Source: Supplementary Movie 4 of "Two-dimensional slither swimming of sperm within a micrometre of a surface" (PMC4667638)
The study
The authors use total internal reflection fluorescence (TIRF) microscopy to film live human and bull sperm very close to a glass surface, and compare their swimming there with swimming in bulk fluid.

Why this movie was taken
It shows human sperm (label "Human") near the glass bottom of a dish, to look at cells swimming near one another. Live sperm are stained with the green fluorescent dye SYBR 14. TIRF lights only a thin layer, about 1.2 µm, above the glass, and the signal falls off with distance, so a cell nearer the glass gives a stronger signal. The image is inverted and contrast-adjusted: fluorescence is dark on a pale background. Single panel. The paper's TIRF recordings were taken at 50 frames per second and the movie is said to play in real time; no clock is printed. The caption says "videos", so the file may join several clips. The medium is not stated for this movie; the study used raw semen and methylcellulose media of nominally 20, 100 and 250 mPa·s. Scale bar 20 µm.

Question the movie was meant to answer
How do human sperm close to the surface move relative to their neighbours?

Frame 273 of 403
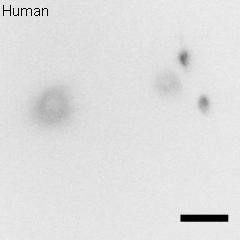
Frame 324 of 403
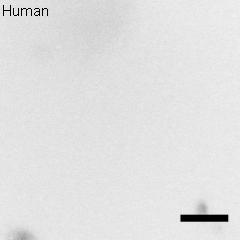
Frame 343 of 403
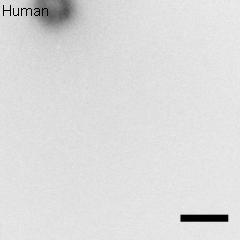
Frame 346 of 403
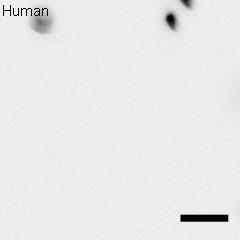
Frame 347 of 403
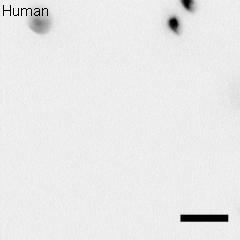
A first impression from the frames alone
Clockwise curving seems tied to nearness to the glass: cells that are high up run straighter or turn the other way. Compact, in-focus cells bend clockwise as displayed on different headings: the first pair (down, then left), the last newcomer (left, then up), and both members of the last pair. The diffuse high cell in the fifth clip (346-391) runs nearly straight at comparable speed. In the fourth clip the crossing cell bends slightly clockwise while intermittently compact (253-288), then turns by tens of degrees anticlockwise once it becomes a broad haze (299-322). Known: a wall can turn a chiral beat into circling. New here: one cell may change turning sense as it leaves the wall, which would act as an internal control against bulk flow. Only two high cells are available, and haze centroids are imprecise.

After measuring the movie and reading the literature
Human sperm turn clockwise near glass; height link unproven
Fifteen of sixteen moving sperm close to the glass bend clockwise, as the paper already reports, but of three high, blurred sperm only one changes course anticlockwise, by an abrupt swing, so the movie does not show that height sets the turning direction.

What fails or cannot be run comes first. The claim that height sets a sperm's turning sense needs measured heights, several high cells and clockwise turning that reverses on lift-off. Height is not measured here, only blur; there are three high cells, and the one said to reverse was not turning clockwise beforehand. Movie 2 left too few high cells to test it.

What is seen near the glass is solid and already published. Of 16 moving compact cells, 15 bend clockwise as displayed, 13 with intervals excluding zero; one in clip 4 bends 15° anticlockwise. The paper gives 56-75% clockwise for surface-aligned human sperm (Fig 4a). Movie 2 gives 7 of 7 tracks at 250 mPa·s but only 8 of 14 and 5 of 9 at lower viscosities, and bull sperm lean anticlockwise, 30 of 46.

What is seen higher up is mixed. The clip-4 crossing cell is straight while intermittently compact (-1°, interval -29 to +33). Afterwards its course lies about 20-37° anticlockwise, in both the haze and a tail-like spot. No compact cell turned 30° or more that way in 97 overlapping windows, so the change is outside their range. But it comes with a backward swing at frames 293-305, and the fitted turn changes sign with the window: -63° from 303, +44° from 293. Injected hazes with 56° turns were recovered within 9°, so a smooth arc would have shown. The clip-5 high cell turns +29° overall and -13° in its later part; a third, in clip 2, +8° with a wide interval. So 1 of 3 high cells fits the reader's idea, and that one abruptly.

'High cells run straighter' also meets a contrary result in the paper: human bulk swimmers have higher unsigned curvature and lower linearity than slither ones (Fig 5), though wobble enters those measures.

The likeliest account is a near-wall swimmer leaving the glass with a swing onto a new course, probably by rolling. Single rolls that switch circling sense are reported in mouse and bovine sperm, and human sperm roll in one direction near surfaces. This mechanism is untested here. I had hoped its flicker would mark it as rolling, but three compact cells that bend clockwise flicker as often by the same measure. Projection of a tilted, climbing cell remains a real rival.

Nothing new is established beyond one cell's course change; the signed-curvature question stays open in what I read.

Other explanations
(a) Height-set reversal of turning sense. For: X leaves anticlockwise of its old course (1 of 3 high cells), beyond any compact window (0 of 97); Z's late part is -13. Against: no clockwise turning in X to reverse; Z overall +29; H +8; low cells R3 (-15) and one in Movie 2 (-31 [-38,-24], frames 312-335, a check, checked by eye) also turn anticlockwise. About 7%.
(b) High cells simply lose the clockwise bias. For: X's early part and H are consistent with zero. Against: the intervals are 50-60° wide and also allow compact-like turning; Z is clockwise overall; and the paper finds human bulk swimmers LESS straight than slither ones (higher mean curvature, lower linearity, Fig 5d,f), which is against 'high cells run straighter' though it is unsigned and includes wobble. About 15%; compatible with the best explanation.
(c) Projection or defocus bias: a tilted climbing cell, cut by the frame edge. For: fit jumps at 293-305 and retreat after 323; up to 9° bias in injected hazes. Against: injected 56° turns recovered; tail spot agrees. A tilted head was not simulated. About 20%.
(d) Flow or drift. Against: clockwise turning on several headings in one clip (clip 5). Under 3%.

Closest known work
Nearest: PMC4667638 (source, opened): the same clockwise bias in human sperm and the slither/rolling contrast. Left as new: nothing established; only one cell's course change at lift-off.
PMC4354980 (opened, passages): mouse; non-rolling cells circle, and one productive roll abruptly switches circling sense. Closest precedent for a cell changing sense; other species.
PMC8387022 (opened, passages): bovine; non-rolling cells circle, rolling makes them progressive, infrequent rolling switches clockwise and anticlockwise. Other species; no signed curvature against height in the passages I read.
PMC8249298 (opened, passages): human sperm near upper and lower surfaces roll in one direction on almost straight averaged paths.
PMC10729817 (opened, passages): human sperm at least 8 µm up rotate in one conserved direction; rolling suppressed in 36% in viscous non-capacitating medium.
PMC8187733, PMC6023239: search listing only.

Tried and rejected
Joint Gaussian tracking failed on hazes; replaced by defocused-disc fits. The disc tracker left Z for other cells after about frame 361, so Z was refitted with neighbours masked and hand waypoints. Movie 2 as a height test: too few hazy tracks. Flicker as a mark of rolling in X: not distinctive. The chord-change test could not be run on Z (late part) or H, whose tracks are too short. The sign-test value in a check used a provisional count and is not used.

